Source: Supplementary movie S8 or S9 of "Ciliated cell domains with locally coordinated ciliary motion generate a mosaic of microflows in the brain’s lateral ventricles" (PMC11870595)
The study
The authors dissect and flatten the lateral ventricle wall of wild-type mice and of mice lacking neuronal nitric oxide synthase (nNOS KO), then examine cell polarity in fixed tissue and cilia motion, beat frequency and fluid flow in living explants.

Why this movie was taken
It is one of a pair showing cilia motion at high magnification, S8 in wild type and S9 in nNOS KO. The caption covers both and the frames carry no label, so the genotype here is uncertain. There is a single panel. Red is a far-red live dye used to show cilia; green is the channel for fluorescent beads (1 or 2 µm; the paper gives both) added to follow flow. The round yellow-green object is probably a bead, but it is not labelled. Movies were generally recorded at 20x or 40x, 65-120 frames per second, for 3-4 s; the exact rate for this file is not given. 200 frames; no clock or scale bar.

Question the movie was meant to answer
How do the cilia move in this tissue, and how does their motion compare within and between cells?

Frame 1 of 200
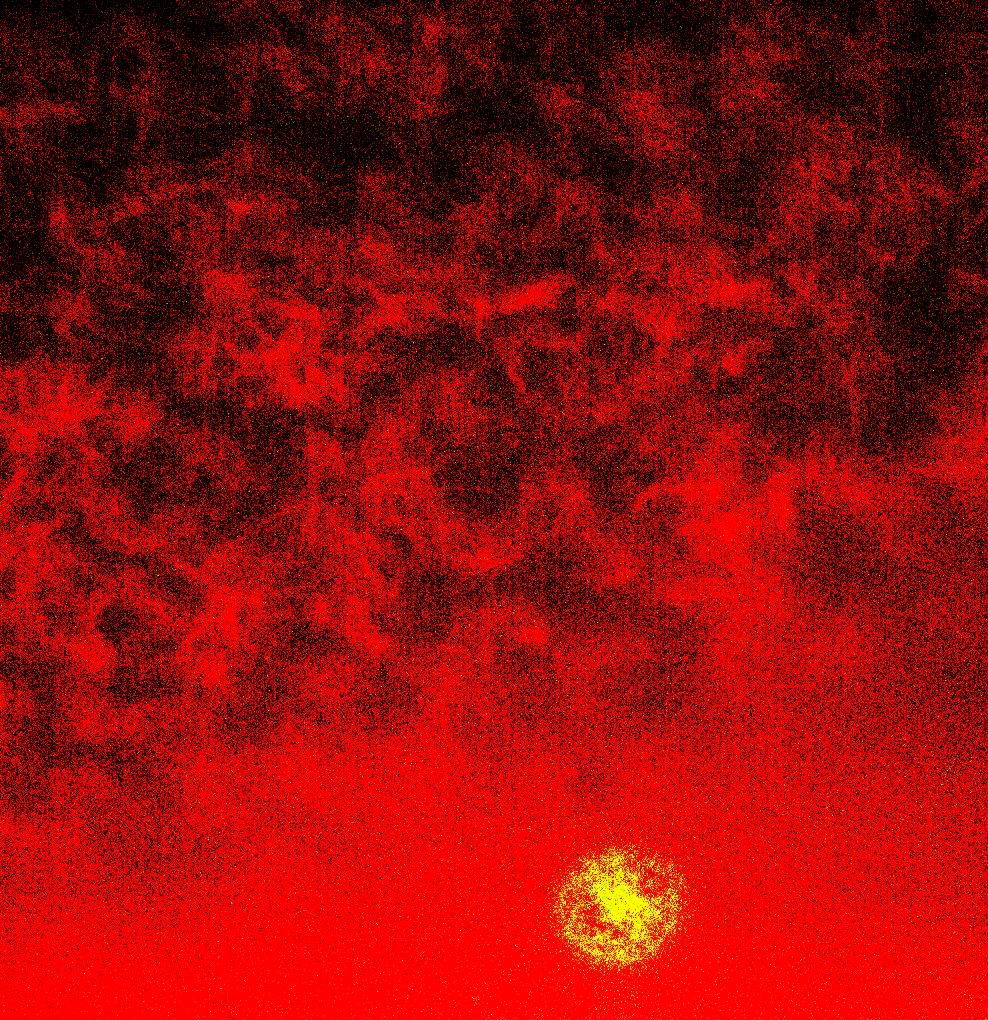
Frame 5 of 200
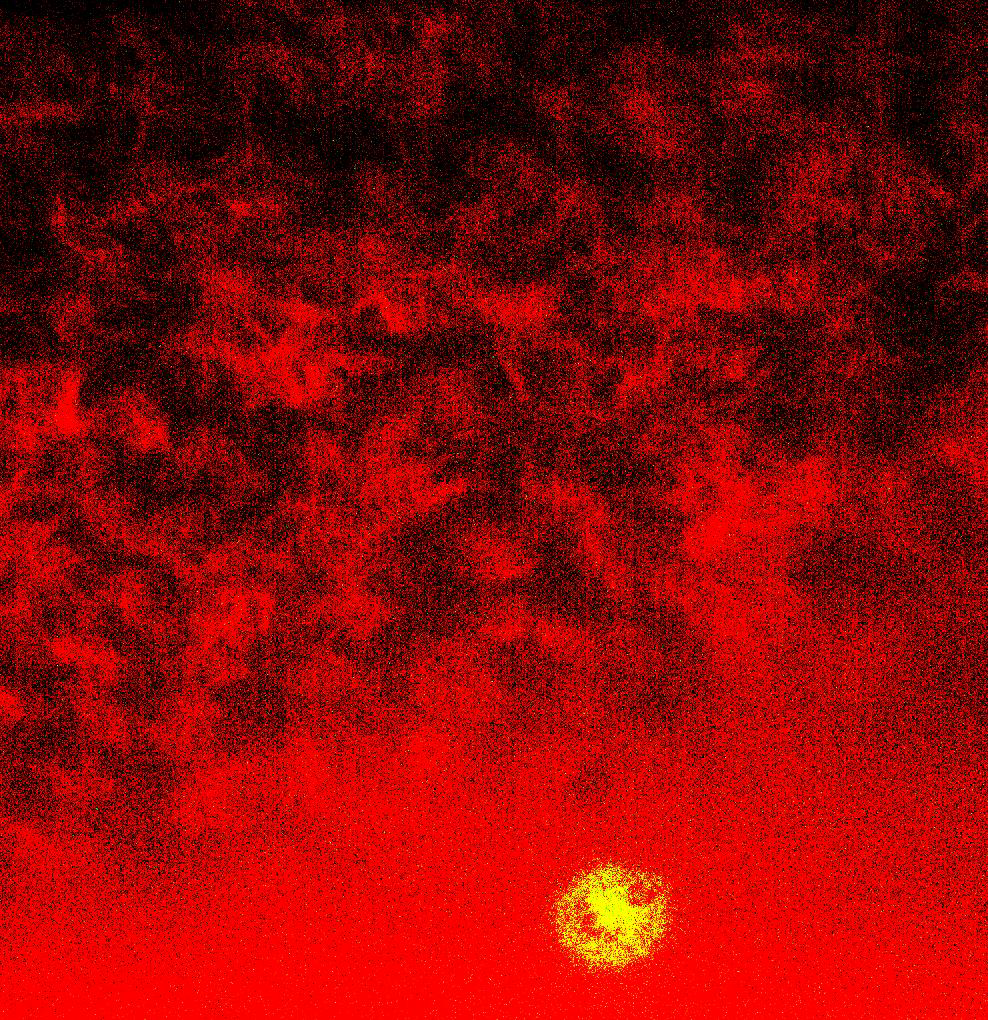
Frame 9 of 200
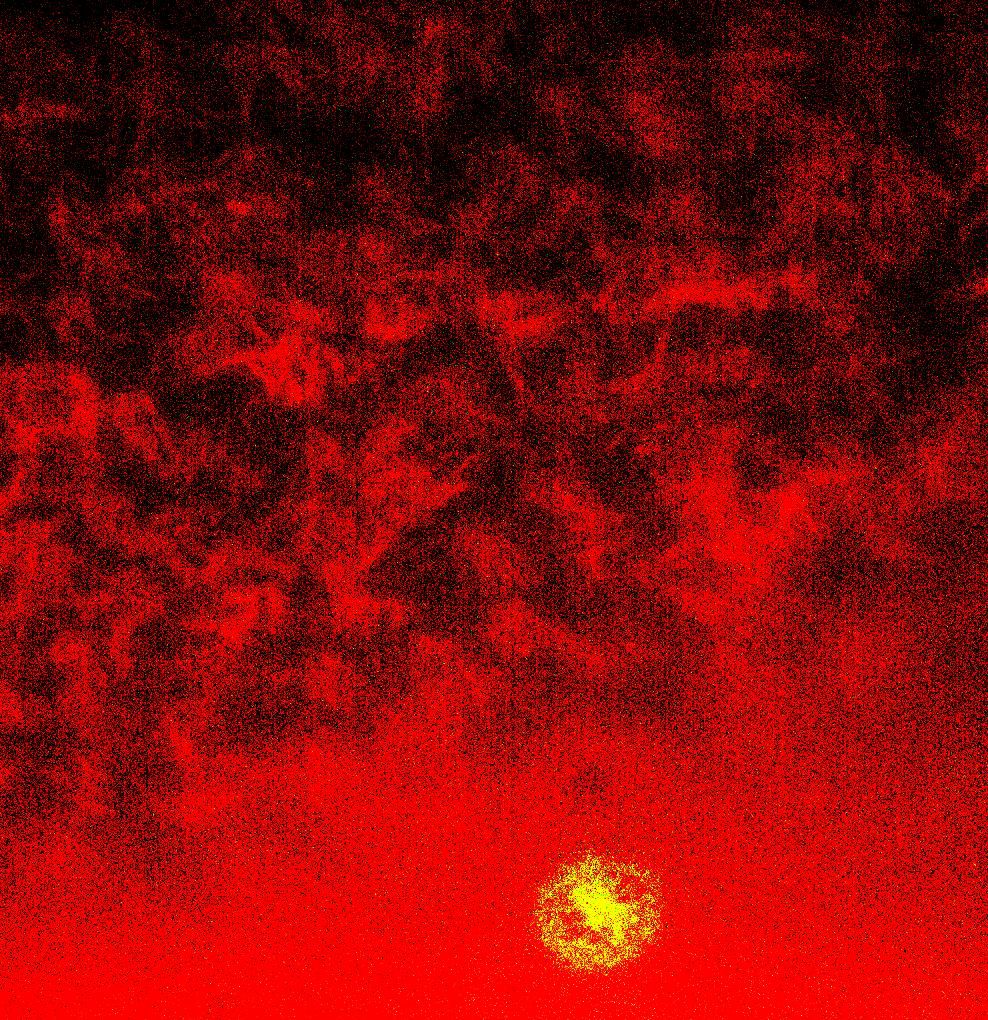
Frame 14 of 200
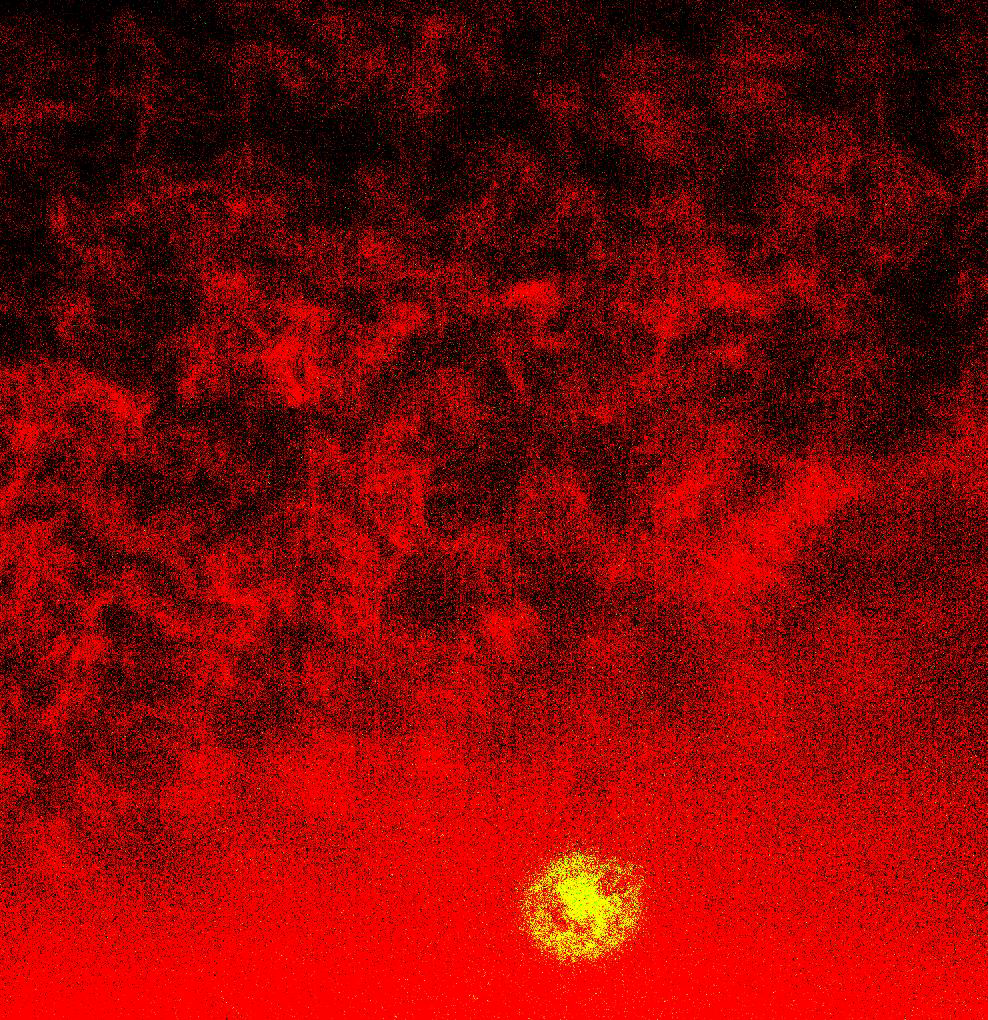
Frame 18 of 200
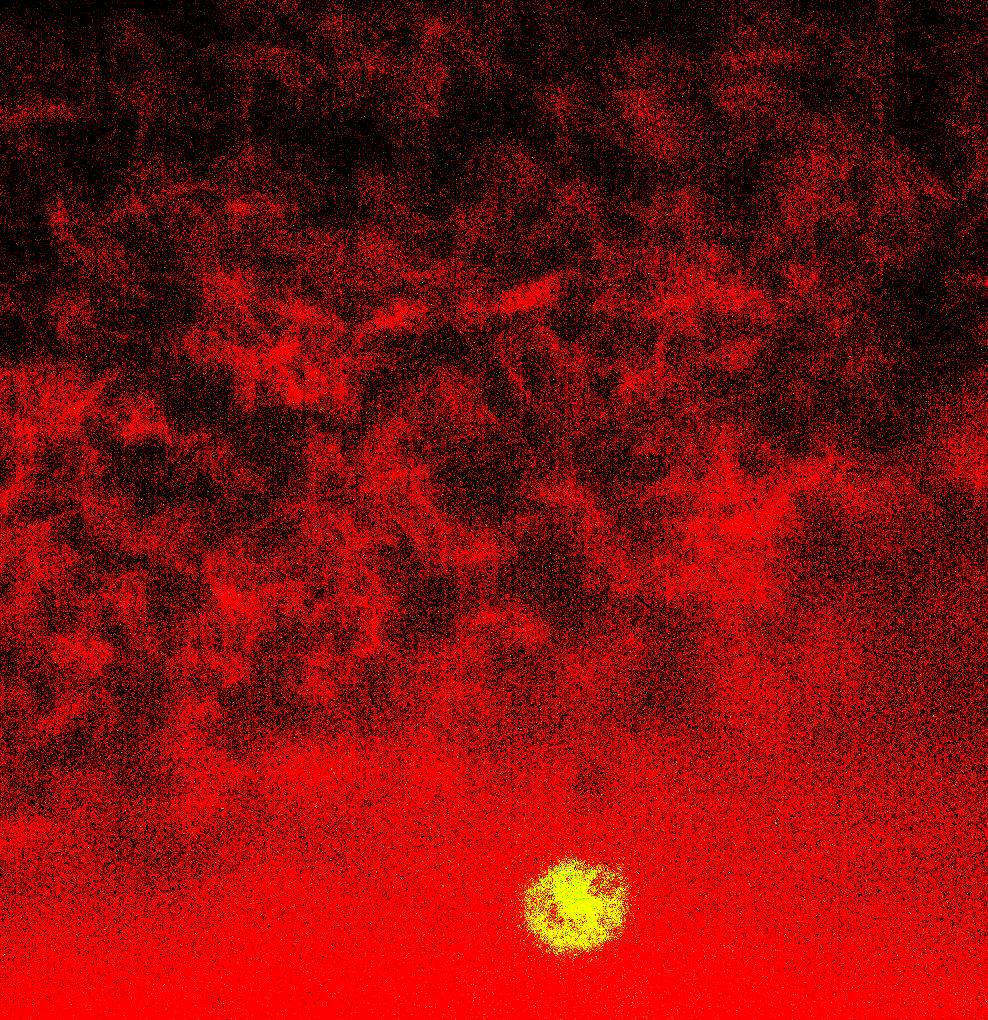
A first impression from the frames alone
One tuft beats as a strong sawtooth: a long, steady crossing, then a return at least several times faster. Seen: in each of about 12 cycles the dye signal crosses the tuft toward the haze along a nearly straight diagonal lasting most of the ~17-frame period, then returns away from the haze in a few frames. From other work, a fast effective stroke and a slow recovery stroke are expected, so this is the tuft where the power stroke could most easily be assigned: the candidate fast direction is away from the haze. Inference: the constant slope could instead be a metachronal wave passing through cilia of one or two cells, followed by near-simultaneous movement. The two readings give different within-cell coordination, which is what the movie was made to examine. The notes counted the returns but did not use this asymmetry.

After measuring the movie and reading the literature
Which stroke looks fast depends on the line
One tuft of brain cilia seems to creep one way and snap back, but turning the sampled line makes the two strokes look alike and then swaps which one looks fast, so this picture cannot tell us which is the power stroke.

What could not be settled comes first: single cilia, cell borders, height and genotype are not visible, and curved waves were not simulated, so the cause of the movement and the power-stroke direction remain untested.

Ependymal cilia move cerebrospinal fluid, and the effective stroke is expected to be faster than recovery. The first reader saw a sawtooth in one tuft and proposed its fast limb, away from the haze, as the candidate power stroke, or else a metachronal wave.

The sawtooth is real. In 10 of 10 timed cycles the diagonal takes about 7-11 frames to cross 32 px, while the return brightens those rows within 1.5 frames (window-free average agrees). Drift and duplication do not explain it.

Its meaning changes with the line. Speeds toward and away from the haze are 5.0 and 25.3 px per frame on the drawn line, 8.3 and 7.6 at -40 degrees, and 12.9 and 7.1 at -56 degrees, the tuft's principal axis found independently. On that axis no cycle of 10 reaches three-fold; the median is 1.47-fold in the opposite direction to the candidate. The named refutation, equal speeds on the true axis, is therefore met at -40 degrees (9 of 10 cycles within two-fold) but only approximately at -56 degrees (7 of 10). My first tracker, which gave equality throughout, failed its positive control and is withdrawn as evidence.

Frames show a likely reason. During the sideways sweep the bundle lies parallel to the line, so all points brighten together; in the other half-cycle an oblique strand crosses it. A synthetic bar with equal strokes and changing tilt gives a similar contrast. This geometric reading is about 75% likely for this tuft.

Against it stand the residual faster movement left and toward the haze, a strong one-way index at 40 degrees and optical flow 1.8-fold faster right and up. The first allows a true fast stroke roughly along bead flow (about 25%). A plane wave alone is unlikely, as its synthetic index stays at 1.00 along its axis, but phase lags or two overlapping bundles may contribute.

The speed test covers one tuft in one movie. A weaker index changes with angle in 9 of 10 tufts here and 9 of 10 in media-6, but reversal is built into it.

Fig. 4, the only live-motion figure, shows tracks, arrows and frequency maps, not stroke asymmetry. Different power and recovery paths in ependymal cilia are published, as are rotating bundles in a mutant. What remains is a measurement caution of low interest.

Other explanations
These overlap and do not sum to one.
1. Real fast stroke away from the haze, several-fold (about 7%). For: drawn line; optical flow 1.8-fold right/up. Against: 0 of 10 cycles reach 3-fold in either sense at -56 or -40 degrees, and the -56 median is in the opposite sense.
2. Real fast stroke left and toward the haze, roughly along the bead flow, with slow return (about 25%). For: 1.5-1.8-fold at -56 degrees; centroid jumps 10-16 px/bin left in bins 3-5 against about 4-7 right; first bead goes left, x 618 to 21 in frames 1-151. Against: the strand then lies near horizontal, so the same projection applies; flow shows almost no leftward motion; centroid is bimodal; bead is about 500 px away and often defocused.
3. Metachronal lag within or between cells (sole cause about 10%, some contribution about 35%). For: index +0.78 at 40 degrees, borders unlabelled. Against: a synthetic PLANE wave has index 1.00 at full power, this tuft -0.01 at -40 degrees with maximum power. Curved or rotating waves and two overlapping bundles were not simulated and are not excluded; the power measure includes noise.
4. Edge passing through focus as main cause (about 5%). Against: mean tuft intensity 114-127 over the cycle, bundle followable between frames. No z-stack, so not excluded as a contribution.

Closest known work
Nearest: PMC3555703 (passages opened): rat ependymal cilia at 400 fps, seen beating toward the viewer, deviate about 12 degrees right in power and 12.6 degrees left in recovery. Same: strokes take different paths. Differs: single cilia, no kymograph-angle issue.
PMC7382491 (passages opened): top-view ependymal bundles, planar in wild type, rotational in Rsph9 knockout.
PMC6197291 (passages opened): tracheal cilia with fast effective and slow recovery paths, axis first aligned to greatest motion.
PMC12517402 (passages opened): Tetrahymena tip follows a semicircle with fast and slow strokes; 2D projection often unsatisfactory.
PMC9940908 (passages opened): zebrafish metachronal waves, phase maps preferred to kymographs.
Left as new: only the caution for this one tuft; no new biology.

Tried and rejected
First ridge tracker and its near-equal speeds: rejected after its positive control showed compression. Limb slopes were validated on synthetic bars: true 1:1, 2.3:1 and 5.7:1 gave 7.1/7.1, 14.1/4.9 and 39.4/4.1 (the last overestimated). The 15-degree limb value is unstable (15.0 px/frame) and beyond +15 degrees one limb holds 10% or less of the signal, so those angles were not used. Sign-change counts of the directional index rejected as proof. My earlier statement that all 10 main tufts change sign was wrong: 9 of 10 within the scan. Power-stroke assignment from bead direction is too indirect. Field-wide chirality: none.

